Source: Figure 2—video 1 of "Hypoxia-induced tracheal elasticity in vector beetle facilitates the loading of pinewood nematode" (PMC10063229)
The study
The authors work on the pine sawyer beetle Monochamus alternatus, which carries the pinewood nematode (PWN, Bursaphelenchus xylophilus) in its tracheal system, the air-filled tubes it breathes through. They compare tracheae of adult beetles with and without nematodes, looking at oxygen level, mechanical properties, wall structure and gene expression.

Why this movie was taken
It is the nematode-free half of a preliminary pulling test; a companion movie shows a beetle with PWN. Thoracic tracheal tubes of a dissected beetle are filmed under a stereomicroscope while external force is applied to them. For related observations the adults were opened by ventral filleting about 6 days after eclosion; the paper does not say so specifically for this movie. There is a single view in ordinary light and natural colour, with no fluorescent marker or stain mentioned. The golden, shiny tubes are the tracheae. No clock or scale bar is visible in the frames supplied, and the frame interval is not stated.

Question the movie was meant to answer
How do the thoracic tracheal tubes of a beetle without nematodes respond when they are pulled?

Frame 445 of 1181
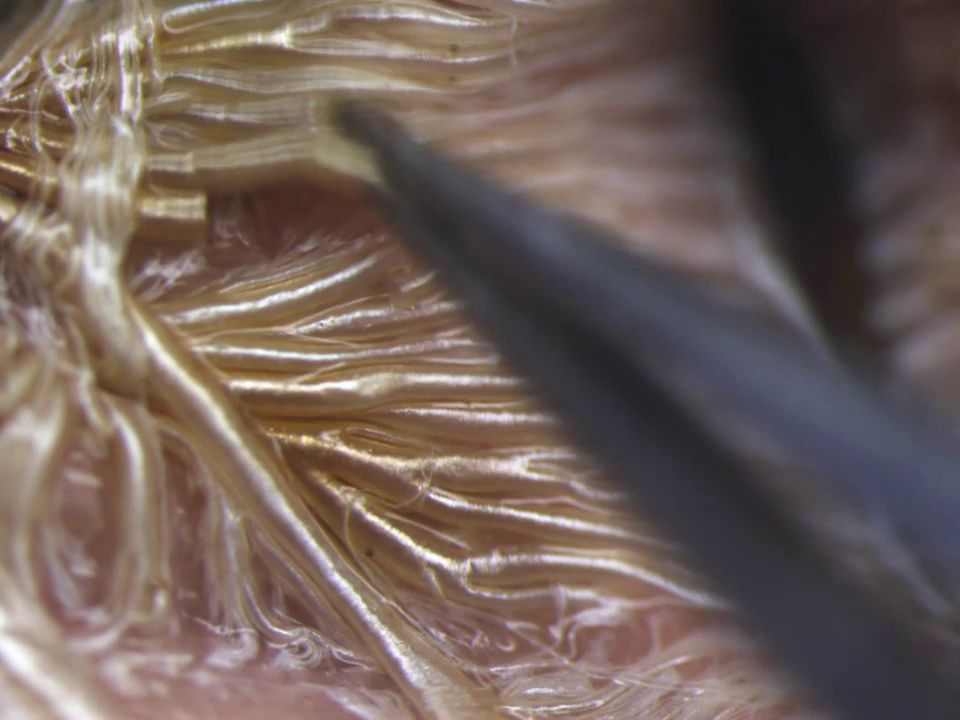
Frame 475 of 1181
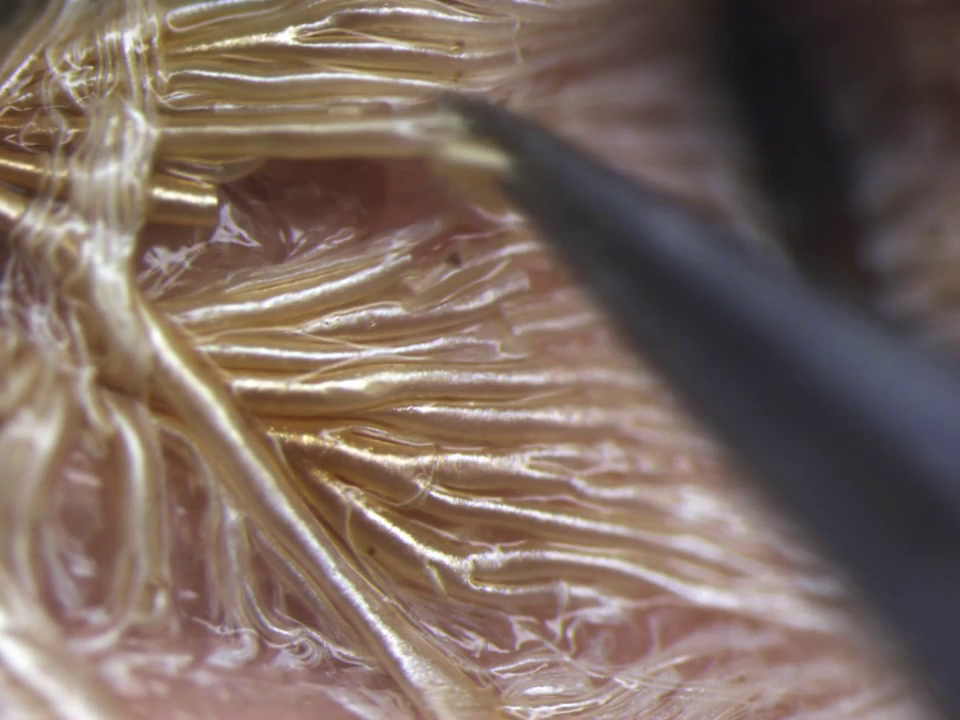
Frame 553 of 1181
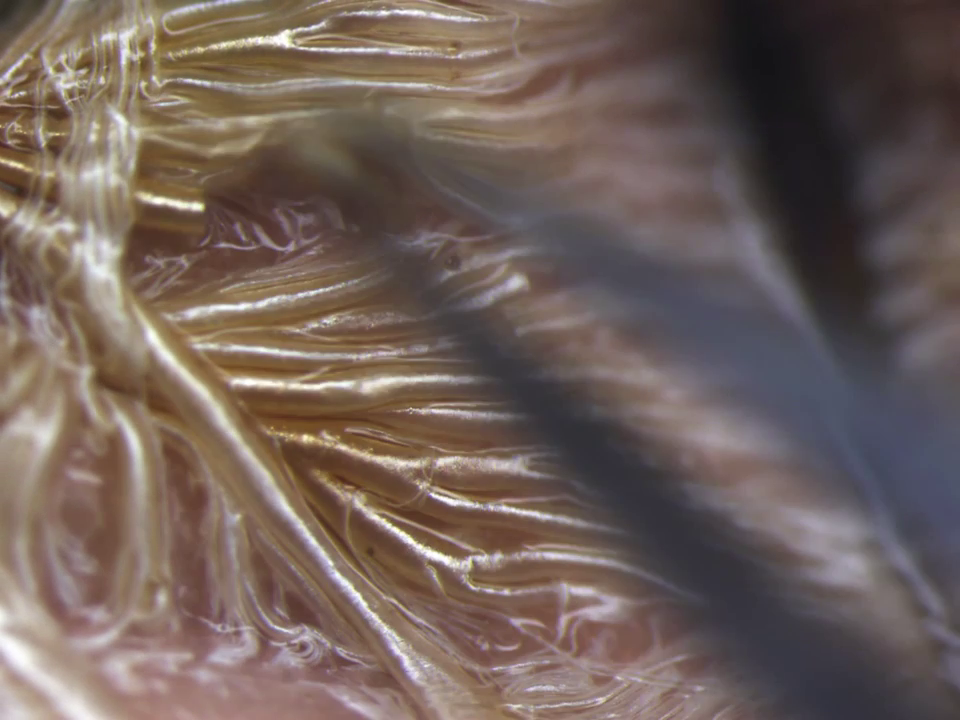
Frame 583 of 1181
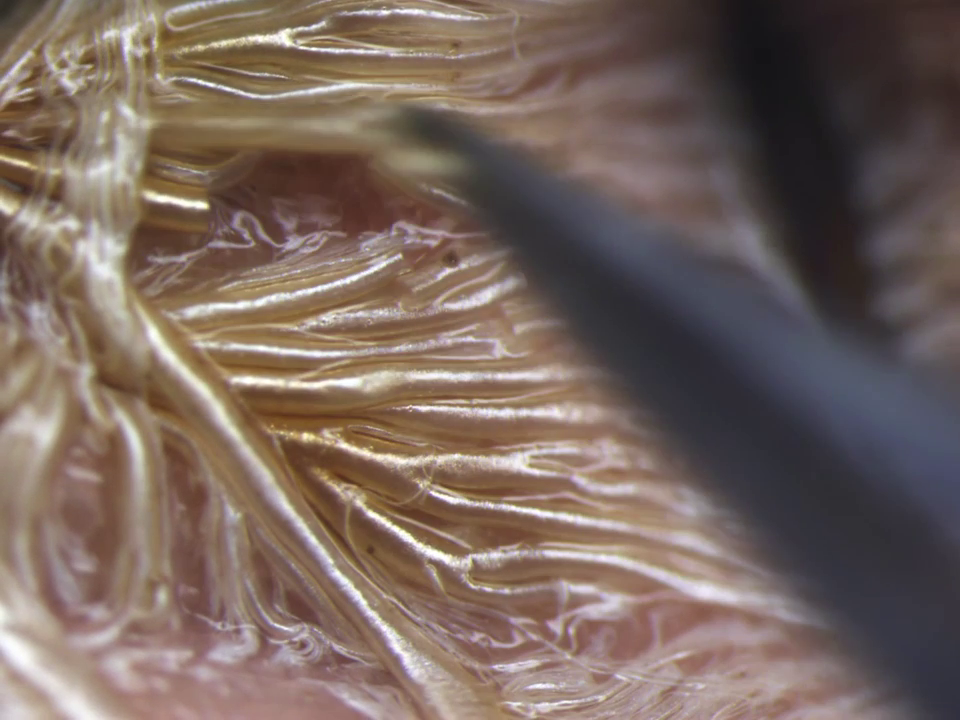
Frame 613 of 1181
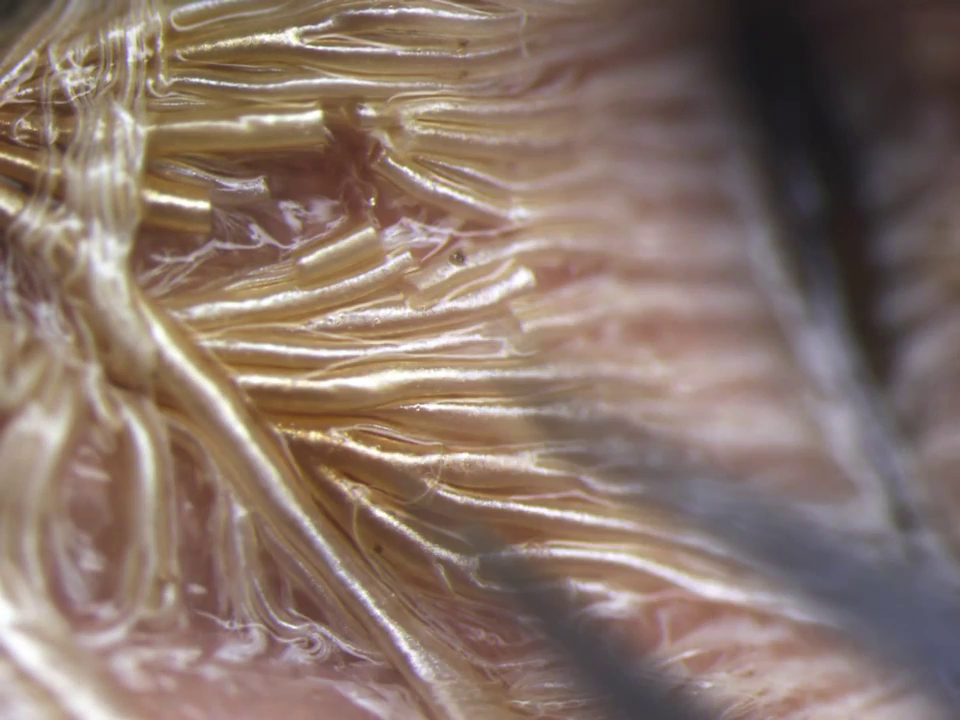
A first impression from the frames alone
Large, partly reversible length change is concentrated at the trunk end of one branch. The step moves out and back relative to the trunk during pulls, while the segment beyond it keeps about the same length before pulling and after breaking. After the second break, the retraction again lies mostly between trunk and step. Inference: a slack length of tube slides out from beneath the trunk, or a short compliant zone sits at the base. Either would spare the branch wall strain during movement.

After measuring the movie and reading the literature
Pulled air tube slides out from under strands
In one of one measurable beetle air tube, over two pulls, a mark on the tube moved out from an overlying bundle of strands and stayed more than half-way out after the tube broke, but whether this was stored slack, stretch or damage cannot be told from the movie.

The strain in the outer part of the tube during a pull could not be measured, because its marks blur and the forceps cover its end. Everything below rests on one tube, in one nematode-free beetle, pulled and broken twice.

The basic movement is real. A crosswise step in the wall reflection sits at x=177, 176 and 177 in three resting frames. During the pulls it moves out from the pale "trunk", from 46 px to 106 around the first break and 119 at frame 601, and ends near 93-101 px. After correction for camera shift, 60-70% of the outward movement remains. The step is a mark on the wall: it recoils about 19 px with the free end at constant separation. Beyond it the tube is about 161 px before pulling and about 170 px after the first break, so the lasting change lies on the trunk side.

The anatomy qualifies the reading. The "trunk" here is a sheaf of strands lying over the branch. Golden tubes reappear to its left and converge on a dark, spiracle-like hub once the view shifts. A new control supports this: between frames 565 and 589 a ring over the hidden course moves 37 px, while the cut tube beside it moves 13. Its match at 589 is weak (0.54), but the motion is visible by eye. Movement therefore reaches past the trunk, and a soft joint confined to a base at the trunk is unlikely.

The same control also went against my simplest account, even stretch from hub to step. The ring is back at its earlier place by frame 613, although the step has gained about 40 px since frame 465. If the ring lies on the wall, the lasting 22% or so is confined between ring and step, close to where the first reader put it. If it lies on loose membrane, that inference fails. It could not be matched in earlier frames.

What is seen is emergence of tube from under a bundle, partly lasting. Why is untested. Straightened slack, stretch or tearing of hidden wall, and friction would each fit; no loop is visible, and protection of the wall was not tested. The neighbouring branch shows little residual (0 of 1), on a poor mark, and the nematode movie has no comparable crossing and mark.

The paper says only that infested tubes become longer and narrower before breaking. Its pulling figure starts the measured ellipse at the trunk edge, so visible length there could include emerging tube; its tied, excised tubes avoid this. The nearest work opened, on ticks, contrasts uncoiling with extension and favours extension. What remains new is one modest example.

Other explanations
1. Slack reserve under the bundle (first reader's first option): for, lasting payout, little outer change, ring back at its old place; against, no loop visible, tubes left of the bundle look straight, partial elastic recoil. 0.35 for the lasting part. That it spares the wall strain is untested.
2. Short compliant zone at a base at the trunk: against, the tube has no base there and net motion of 10-24 px is seen left of the bundle; for, the lasting part does lie near the bundle if the ring is a wall mark. 0.1.
3. Plastic stretch or tearing of hidden wall or attachments by repeated gripping: for, residual still visible at 751-947 by eye. 0.4 for the lasting part.
4. Optical overlap edge: against, constant separation from the free end and three matching rest frames. 0.03.
5. Foreshortening as the tube lifts toward the lens: would need about 60 degrees of rest tilt to double the inner length, yet it looks in focus along its length. 0.05 as main cause; adds error.
6. Moving trunk edge: net 5-6 px to the right, which would hide tube, not reveal it. 0.03.

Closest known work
PMC6091150 (opened in passages; nearest): tick tracheae. It sets coiled excess length against wall stretch judged by taenidial spacing, and reports that tracheae extend in length. Same question; differs in animal, slow feeding and histology.
PMC10063229 (opened in passages; source): these tracheae lengthen under force and differ in modulus; no local strain.
PMC5007674 and PMC7414880 (search abstracts only): cricket air-sac compression; genes for Drosophila airway size. Neither pulls a tube.
Left as new: one tube whose visible lengthening is mainly emergence from under a bundle, with a lasting part. No local strain map of a pulled insect trachea was found, but the search covers titles and abstracts of open papers only.

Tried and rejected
Outer strain under load: cannot be run, no second sharp mark. Step detection fails at 595 (picks 335, near the tip). Upper-mesh template fails after 713 (0.35-0.38). Ring template fails before about 465 (0.23-0.46), so its original position is unknown. Even stretch from the hub, my first preferred account, was weakened by the ring's full return. A trunk-edge reference is unsafe: the lower stump's visible length fell from about 68 px (645) to about 44 (751) after the trunk was cut. Neighbouring branch as replicate: no firm mark, little residual. Wall banding at 487 was too poorly resolved to serve as a gauge.

